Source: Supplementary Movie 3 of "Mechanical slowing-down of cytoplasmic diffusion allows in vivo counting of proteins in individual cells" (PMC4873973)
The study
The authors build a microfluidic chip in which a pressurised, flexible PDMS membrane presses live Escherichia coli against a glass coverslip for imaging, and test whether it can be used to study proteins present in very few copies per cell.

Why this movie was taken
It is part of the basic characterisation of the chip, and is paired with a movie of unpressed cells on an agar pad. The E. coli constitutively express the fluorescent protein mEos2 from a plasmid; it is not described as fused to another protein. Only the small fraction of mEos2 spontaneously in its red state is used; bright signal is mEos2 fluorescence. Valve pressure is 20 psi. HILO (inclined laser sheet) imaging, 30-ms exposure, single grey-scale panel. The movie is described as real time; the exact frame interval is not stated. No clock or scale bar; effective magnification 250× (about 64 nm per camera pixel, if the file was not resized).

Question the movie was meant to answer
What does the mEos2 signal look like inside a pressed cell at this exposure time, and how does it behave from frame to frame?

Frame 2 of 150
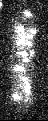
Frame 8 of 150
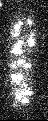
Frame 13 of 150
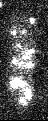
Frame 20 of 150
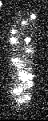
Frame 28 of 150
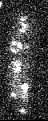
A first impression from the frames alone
MEos2 not described as fused to anything forms compact spots in 30 ms, yet the spots keep changing place. Seen: from frame 2 on, most mEos2 signal is in roughly round patches about a fifth to a quarter of the cell width across. The layout changes over a few frames and foci meet and part. Known: a free protein of this size in unpressed E. coli diffuses at several µm²/s or faster (mEos3.2 about 11, PMC9374337) and should smear in 30 ms. Inference: pressing slows cytoplasmic diffusion roughly tenfold or more without gelling the cytoplasm. Water loss and tighter crowding, squeezing into a thin layer, or a stress response are candidate causes. The background does not state this slowing.

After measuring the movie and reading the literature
Squeezing bacteria slows the proteins inside them
In one E. coli cell pressed flat on glass, freely floating fluorescent proteins show up as separate moving dots instead of a blur because they diffuse roughly ten times slower or more, which is what the source paper states in its title.

The first reader saw mEos2 form compact, moving spots in a pressed E. coli cell and inferred that pressing slows the cytoplasm roughly tenfold without setting it solid. Both hold for the one pressed cell available, and both are the source paper's headline.

The missing tests come first. No mEos2 cell is shown before and after pressing, the frame interval is not given, intensities are clipped, and cell volume was not measured. The cause of slowing is therefore untested here.

What is seen: 8.6 spots per frame in the pressed cell, against 2.0 dimmer, broader detections in the single agar cell. Without any detector, the fluctuation pattern is 3.3 px wide pressed (95% 3.2-3.4) and 5.6 px on agar (5.3-5.9); cropping to the same window changes nothing. The spots move: correlation is gone by the third frame and the peak spreads to 4.6 px after one. Only 5.3% of detections stay put, against 1.3% in the control. A spot fixed through most of frames 92-143 and a steady outline exclude drift.

What is inferred: simulated molecules reproduce the widths at D about 0.8-1.4 um2/s for 30-ms frames, or 0.5 if frames are 60 ms apart; 14 um2/s does not. In the FRAP movies, one cell each, half recovery takes about 8 frames on agar and about 250 pressed.

What went against it: my D sits at or above the paper's 0.3±0.3 at 20 psi. A simple 30-ms model overpredicts the frame-to-frame correlation, which blinking or a longer interval repairs. Even the stuck spot is wider than the paper's point-spread function, so 'diffraction-limited' is generous for this file. SprE spots are compact but mostly still, so that movie does not repeat the motion.

Stuck molecules are a minority. Oligomers are unlikely because unpressed mEos2 is smeared. Wall drag is estimated at under threefold in PMC6200837. Water loss and crowding is favoured, as in the paper, where it is called speculation.

The paper reports the finding in its title and Results, tabulates FRAP in Fig. 2d and prints frames of this movie in Supplementary Fig. 3. PMC6200837 extended it to larger particles. The observation is real and the inference sound, but nothing is left as new.

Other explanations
1. Glass-stuck or immobile molecules as the main cause: about 3%. For: one spot in place through most of frames 92-143 and a bright object in the top-left corner in frames 2-43. Against: only 5.3% of detections persist (control 1.3%) and correlation is gone by lag 3. Stuck molecules exist but are a minority.
2. mEos2 oligomers or aggregates: about 5%. For: clipped brightness prevents copy counting, and single-step bleaching is shown in the paper for SprE-mNeonGreen, not mEos2. Against: unpressed mEos2 is smeared; the FRAP slowing was measured with other fluorescent proteins.
3. Thin-layer geometry or wall drag alone: about 5%. For: area rises 72% and height falls about 50%. Against: flattening does not by itself slow in-plane motion; wall drag is estimated at under threefold (PMC6200837).
4. Better focus and background alone: about 3%. For: the paper reports both improve. Against: D=14 in the same flat box stays broad, and FRAP slows too.
5. Active stress response or dormancy: about 8% as cause. For: not excluded by these movies. Against: large slowing within about 2 min of pressing in PMC6200837.
6. Display clipping: changes apparent sharpness, but cannot make foci persist and spread between frames.

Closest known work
PMC4873973 (source; opened): same finding and same movie, with FRAP at 5 and 20 psi. Nothing of substance is left as new; only the correlation numbers for this one movie.
PMC6200837 (Yu et al. 2018; passages opened): similar valve at 10 psi, cytoplasmic particles; apparent D falls from 0.0092 to 0.0016 with exponent 0.75 versus 0.72; weighs water loss against wall drag and calls the origin elusive. Differs: particles and DNA loci, not free fluorescent protein.
PMC9374337 (passages opened): unpressed mEos3.2 D 11.4±1.6 um2/s; the reader's baseline is correct.
PMC9810338 and PMC6482933 (search openings only, not opened): protein size and diffusion; crowding after osmotic upshift. No compression in the openings shown.

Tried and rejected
Foci sizes alone: overlap and clipping bias them, so correlation widths were used. Lag-2 and lag-3 peak fits and the agar lag-1 fits were unstable. SprE correlation was unusable because running-mean subtraction removes still spots; a recurrence test replaced it, though its far-lag control is itself high (10%). A simulation with a narrower point-spread function suggests slightly higher D (1-2); the stuck-spot version is preferred. Mixed-population models fitted no better. Drift, duplicates, frame 1 and window size do not explain the foci.

